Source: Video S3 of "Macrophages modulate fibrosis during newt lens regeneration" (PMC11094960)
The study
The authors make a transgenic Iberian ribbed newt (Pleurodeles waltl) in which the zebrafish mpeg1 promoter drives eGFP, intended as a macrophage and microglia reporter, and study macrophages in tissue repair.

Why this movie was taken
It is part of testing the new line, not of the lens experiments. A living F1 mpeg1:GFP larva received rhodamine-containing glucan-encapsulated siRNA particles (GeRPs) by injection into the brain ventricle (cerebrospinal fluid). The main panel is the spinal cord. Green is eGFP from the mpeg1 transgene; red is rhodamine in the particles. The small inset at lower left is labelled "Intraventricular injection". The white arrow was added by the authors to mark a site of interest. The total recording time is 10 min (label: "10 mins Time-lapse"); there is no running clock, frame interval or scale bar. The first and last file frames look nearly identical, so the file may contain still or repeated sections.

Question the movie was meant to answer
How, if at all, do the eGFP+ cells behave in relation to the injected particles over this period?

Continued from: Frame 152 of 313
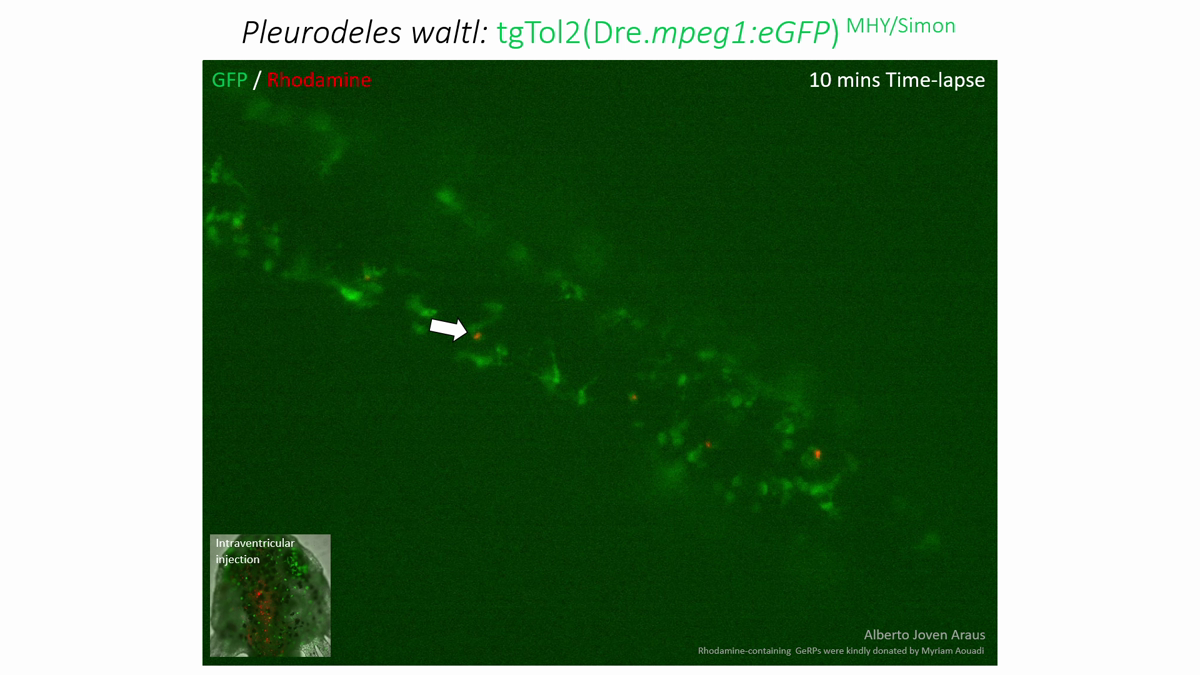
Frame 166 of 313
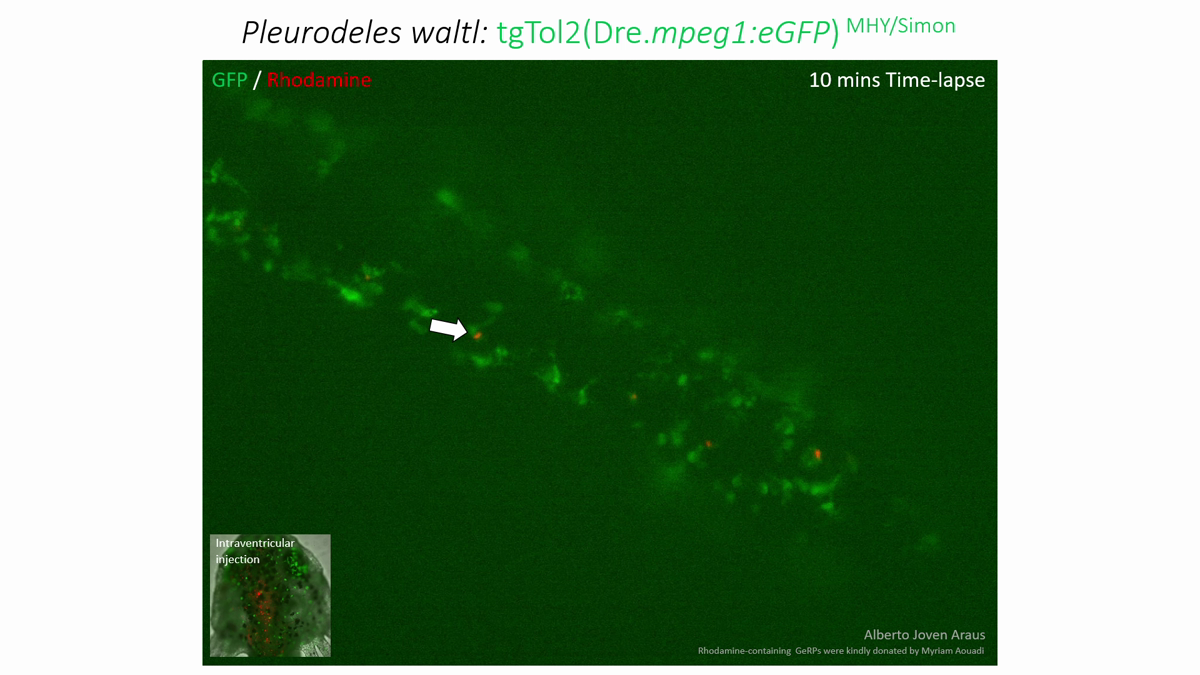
The crescent-shaped eGFP+ cell is concentrating eGFP at the end of its arm, right beside the arrowed particle. The broad tip has become a rounded swelling against one side of the rhodamine, brighter at its peak than the cell body itself, while the stalk behind it thins and the body has lost about a third of its first eGFP signal. Body, arm and swelling together hold roughly the same total as before, so cytoplasm has probably flowed down the arm. In the zebrafish brain, microglia can engulf targets in phagosomes at the tips of long branches (PMC9674339), and in the zebrafish cord they extend bulbous protrusions tipped with cups (PMC4553390). If the membrane is touching, glucan receptors could now be engaged, but the swelling sits to one side and does not enclose the particle. A cell shifting its contents into a leading process to crawl would look similar.

The particle stays in place, so it is not being carried. The cell opposite has lost most of the eGFP from one arm and is more compact, which makes converging attack by both neighbours less likely. Behind the arrow, the hooked cell has straightened into a band and a small eGFP+ body beside it has curved into a sliver, so general surveying continues.

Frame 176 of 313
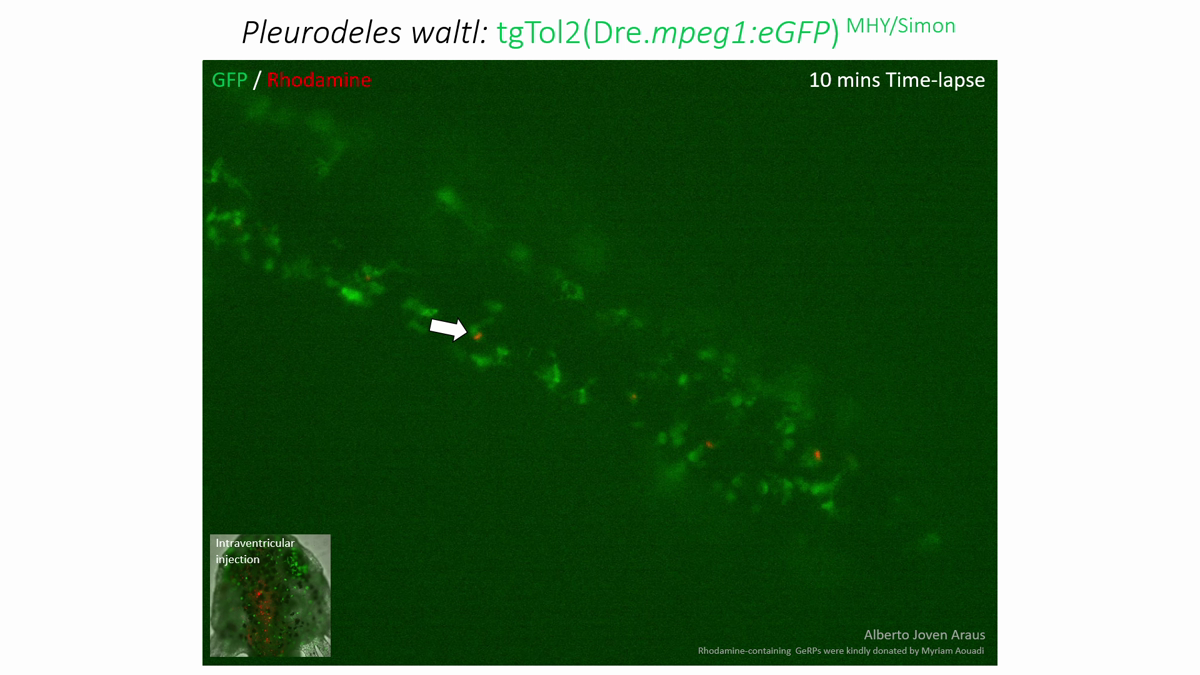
The crescent-shaped eGFP+ cell keeps a rounded swelling against the arrowed particle while the stalk behind it parts from the cell body. The swelling is slightly brighter than before, but the stalk fades out close to the body, leaving a narrow dark gap there. Cytoplasm has probably moved along the arm into its tip, leaving a neck too thin to resolve; a stretch of stalk slipping out of focus would look similar. The swelling is unlikely to be an unrelated cell, because it grew at the end of a continuous arm while the body lost a similar amount of eGFP. Two overlapping cells, one of which crawled out to the particle, would fit as well.

The swelling's persistence favours lasting contact over a passing probe, but eGFP still lies on one side of the rhodamine, and the particle has not been drawn toward the cell body. The cell opposite stays compact with its gap open. Behind the arrow, the small curved sliver of eGFP straightens, so reshaping continues away from the target. Engulfment is not shown.

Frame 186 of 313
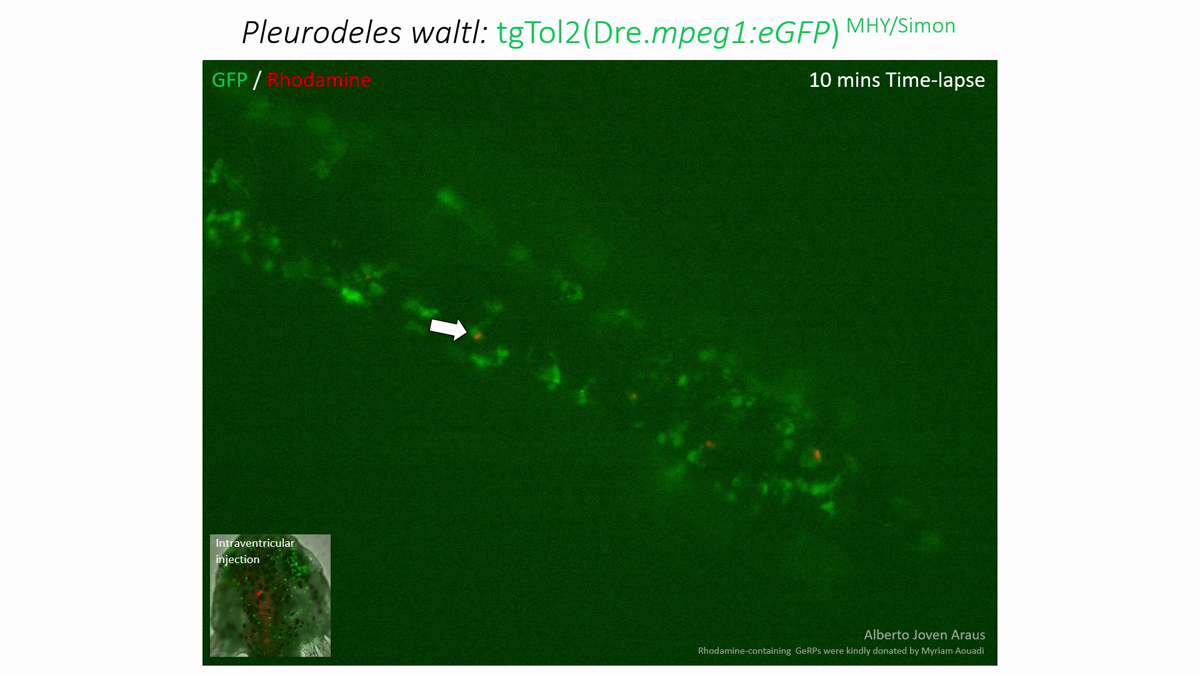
The crescent-shaped eGFP+ cell's process tip probably settles closer onto the arrowed particle. The swelling is as bright as before and overlaps the rhodamine more than at any earlier moment, so its edge now merges with the particle. Membrane spreading over part of the shell would produce this; so could the tip sliding above or below it. The stalk still ends short of the cell body, so the connection remains unresolved.

The particle's blurred image is slightly broader but stays in place, which is too subtle to show handling by the cell. eGFP is still strongest on one side, and there is no enclosing rim.

Elsewhere, a cell in the nearby cluster extends a clearer, longer process away from its own particle while its neighbour rounds up, so surveying continues independently of the arrowed target.

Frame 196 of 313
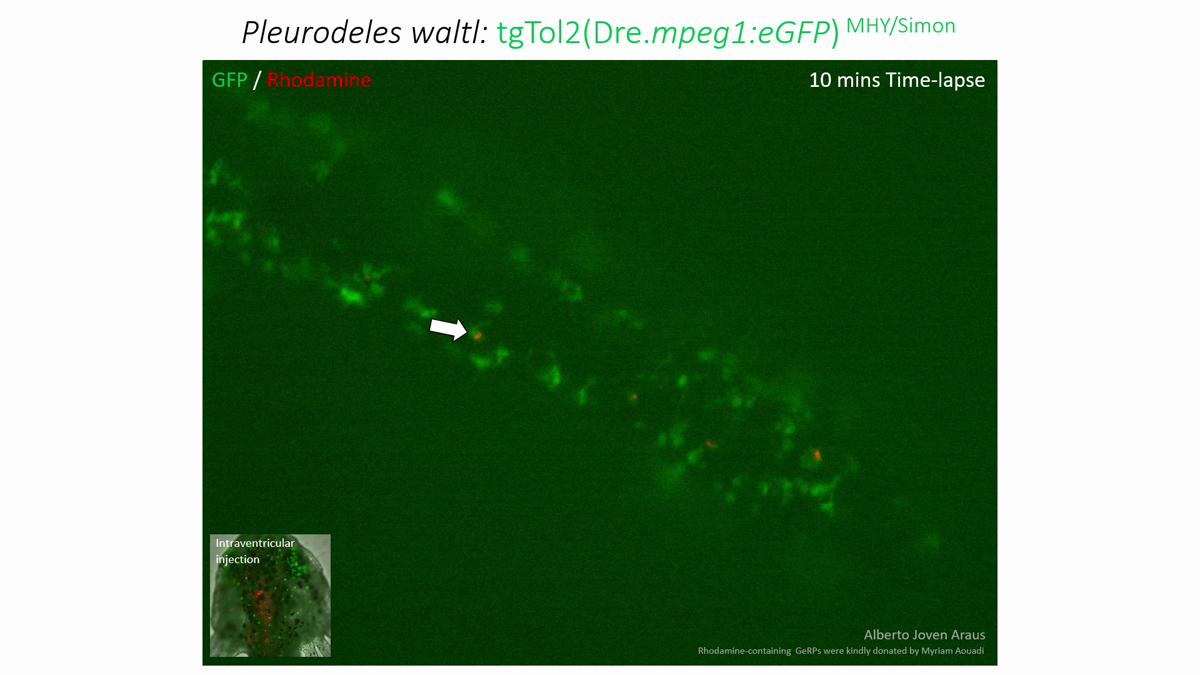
The eGFP mass at the arrowed particle stays there as the arm that built it comes apart from the crescent-shaped cell. That cell's body is now a compact oval, and a clear dark gap separates it from the rest of the arm, whose remaining length still joins the mass at the rhodamine. An arm withdrawn by its cell body would shorten from the tip; this one is disappearing from the body end. The tip may therefore be held by adhesion to the particle while the neck thins below resolution, or a piece of cell may have been left behind, or the neck may have slipped out of focus.

The mass is somewhat dimmer than before but still brighter at its peak than the oval body. The particle neither follows the body nor gains an eGFP rim, so no transport or engulfment is shown.

In the nearby cluster, eGFP+ lobes stand out more separately around their particle, whose rhodamine looks fainter. Cells may be reshaping around it, though a small change in depth could look the same.

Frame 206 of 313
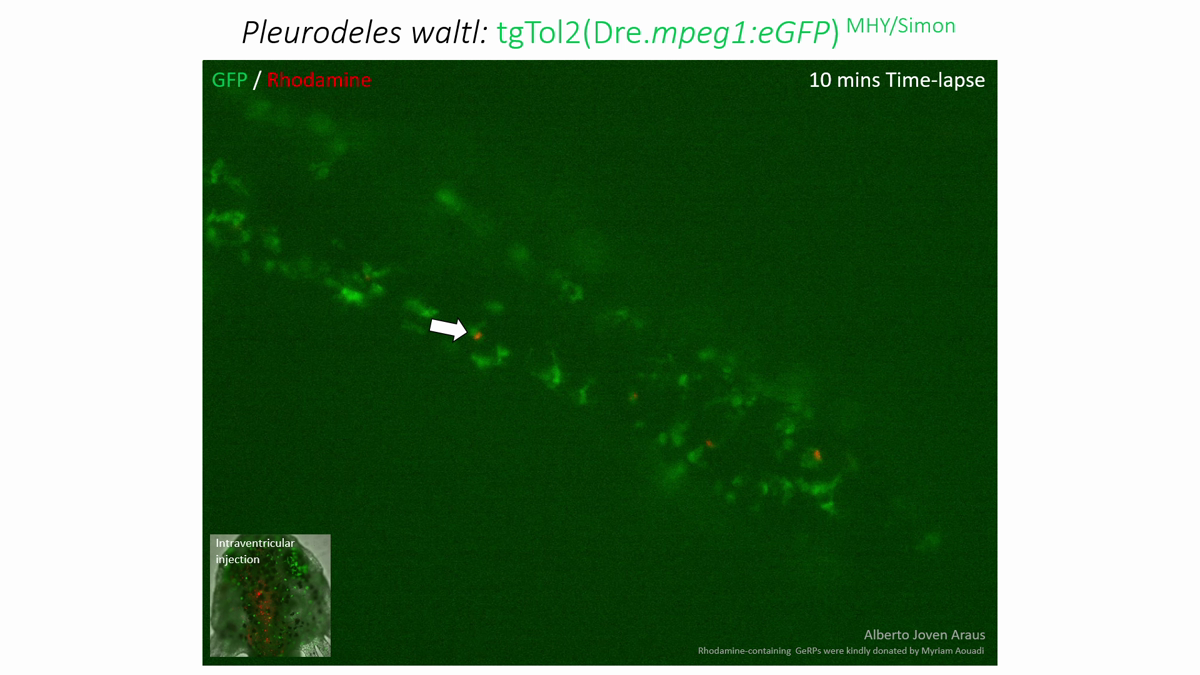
The eGFP+ mass at the arrowed particle hardly changes, but the remnant of its arm keeps shortening toward it. A short streak still points from the mass to the crescent-shaped cell, whose body remains a separate oval across a wider dark gap. The arm is thus being drawn in at the particle end and not toward the cell body, as would happen if the mass had become the larger, anchored part of the cell, or had detached and was rounding up. A tether too thin to resolve could still join the two. The particle looks a little more compact, perhaps from a slight turn, but it has not been moved or enclosed.

Behind the arrow, the small eGFP+ sliver beside the former hook has drawn out into a thin streak, probably extending or coming into focus, and the cell opposite the crescent has a sharper outline without closing its gap. These changes appear in one step between recorded images, about half a minute apart if the images are evenly spaced.

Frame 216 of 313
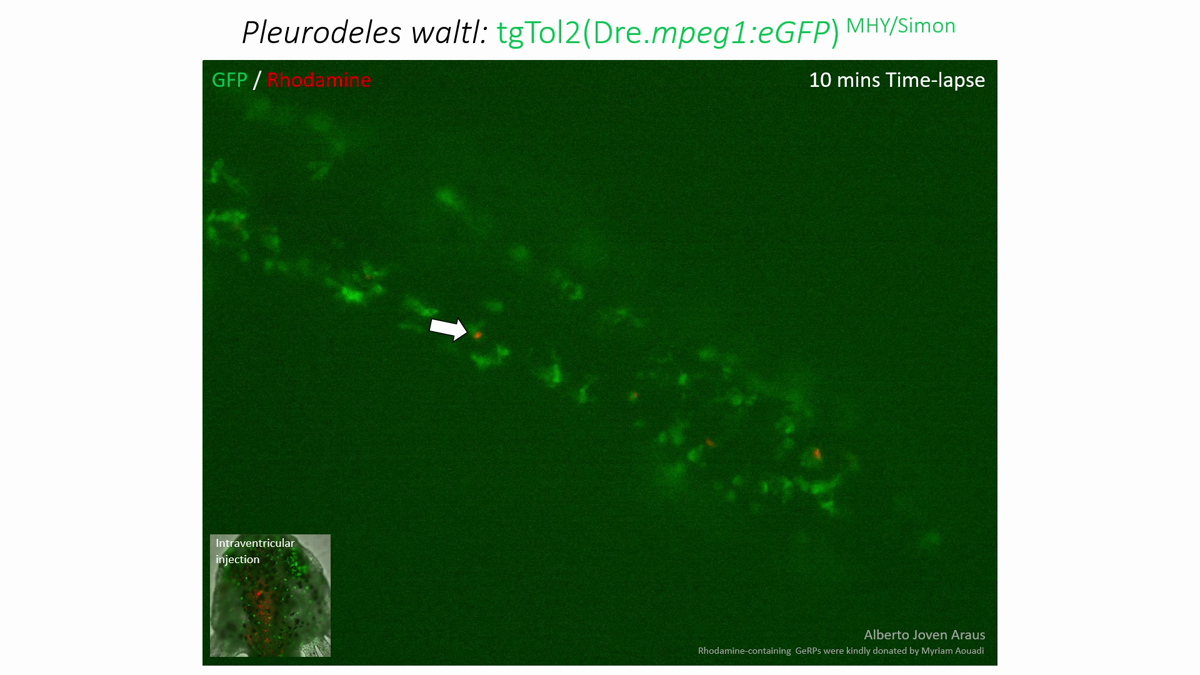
The eGFP+ mass holds its place at the arrowed particle and spreads a little. It keeps nearly the same brightness against one side of the rhodamine but covers a slightly wider area, with one short point directed toward the crescent-shaped cell's oval body, still across a dark gap. Spreading of an attached process or small cell over its surroundings would look like this, and so would a slight change in depth. The point's direction matches the arm that was there before, so it is probably the last of that arm. The particle stays in place, so the cell is not visibly towing it, and no eGFP rim encloses it.

The streak behind the arrow is longer and better defined, pointing away from the particle, so that phagocyte is probably extending a process elsewhere. One cell material staying at the particle while a near neighbour extends away from it fits ongoing surveillance, not a shared advance.

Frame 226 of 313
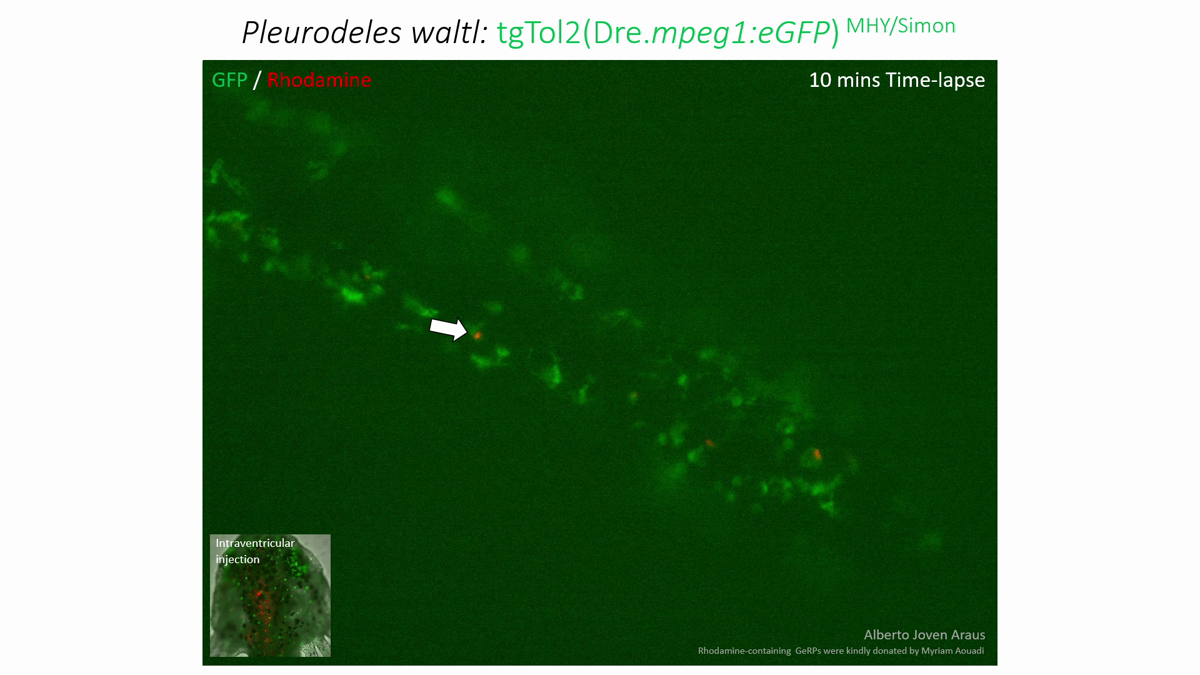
The eGFP+ mass at the arrowed particle persists without becoming a clear engulfment. It keeps its place, its area and its short point toward the crescent-shaped cell, with little change in brightness, so contact, if that is what it is, is now lasting and not a passing touch. The particle stays in place without an eGFP rim.

Behind the arrow, the small eGFP+ cell or fragment that had stretched into a streak now has its brightest part at the far end, with a dim trail behind. It is probably moving by sending out a process and shifting its contents into the leading end, away from the arrowed particle. The eGFP at the arrowed site gathered at the end of an arm in the same way, so such a transfer may be ordinary locomotion and need not be a response to a particle. Farther along the cord, the elongated cell now shows a faint fine line on the side nearer the particle, perhaps a thin branch, though it ends well short of it.

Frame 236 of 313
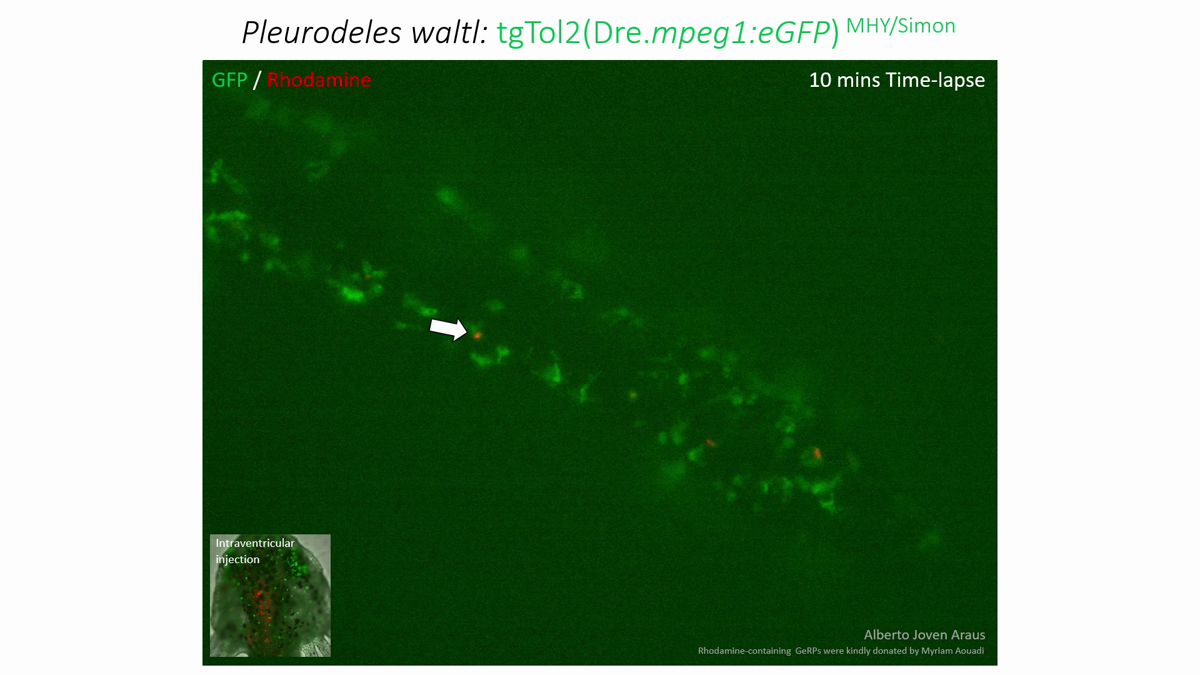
The eGFP+ cells keep adjusting their edges, while the eGFP mass at the arrowed particle neither engulfs it nor lets go. It lies against the same side of the rhodamine, about as bright as the rounded crescent cell across the gap, and no link between them can be seen. The particle stays in place. The cell opposite has sharpened one lobe into a short, necked projection, probably local protrusion, yet the gap remains.

Farther along the cord, the compact spot combining rhodamine and eGFP has become mainly eGFP. The change has built up over the recording: its eGFP has grown by about half while its rhodamine peak has more than halved since its brightest, and in this step the remaining rhodamine moves from one edge to the centre of the eGFP. A phagocyte closing around a particle and carrying it deeper would look like this, and so would a cell sliding over a particle or the pair drifting in depth. It is a better candidate for uptake than the arrowed site, where eGFP still lies on one side only, but enclosure was not resolved.

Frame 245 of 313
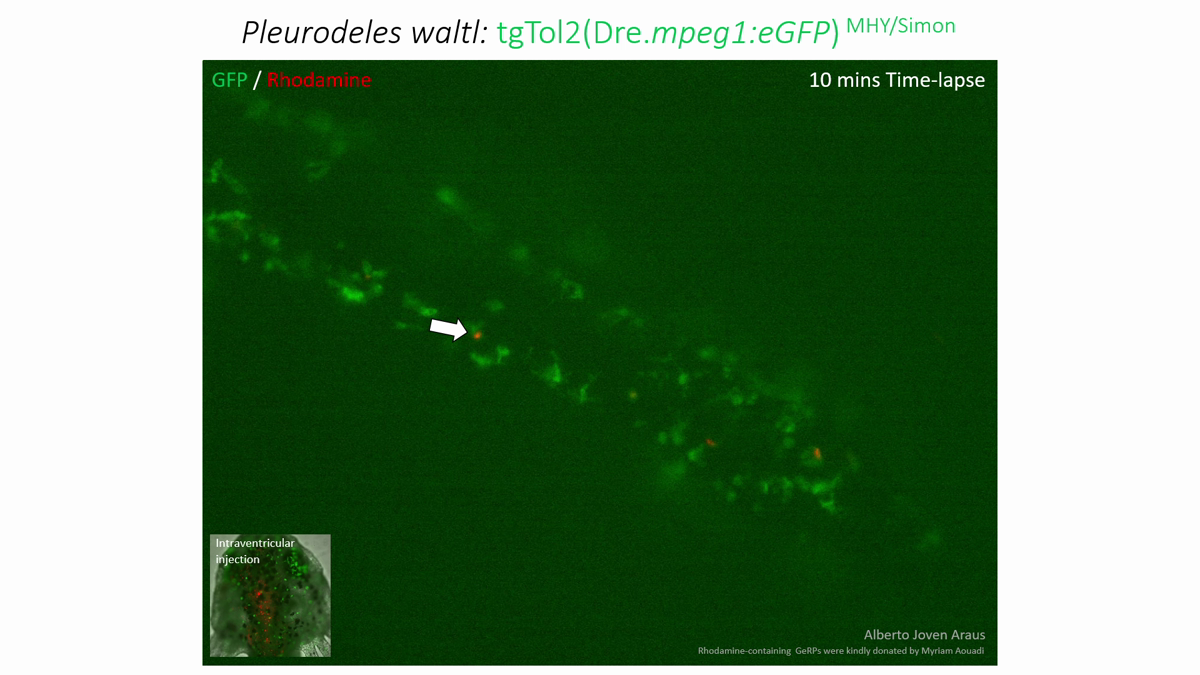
The eGFP+ phagocytes and their particles show no visible change. The eGFP mass still lies against one side of the arrowed rhodamine, the neighbouring cells keep every lobe and gap, and the compact spot combining both signals farther along the cord looks the same.

Living, remodelling cells would hardly keep even their faintest edges fixed, so this is one recorded image held on display. The lack of change therefore does not show that the phagocytes have paused, or that the contact at the arrowed particle is stable. It adds nothing for or against uptake at either site.

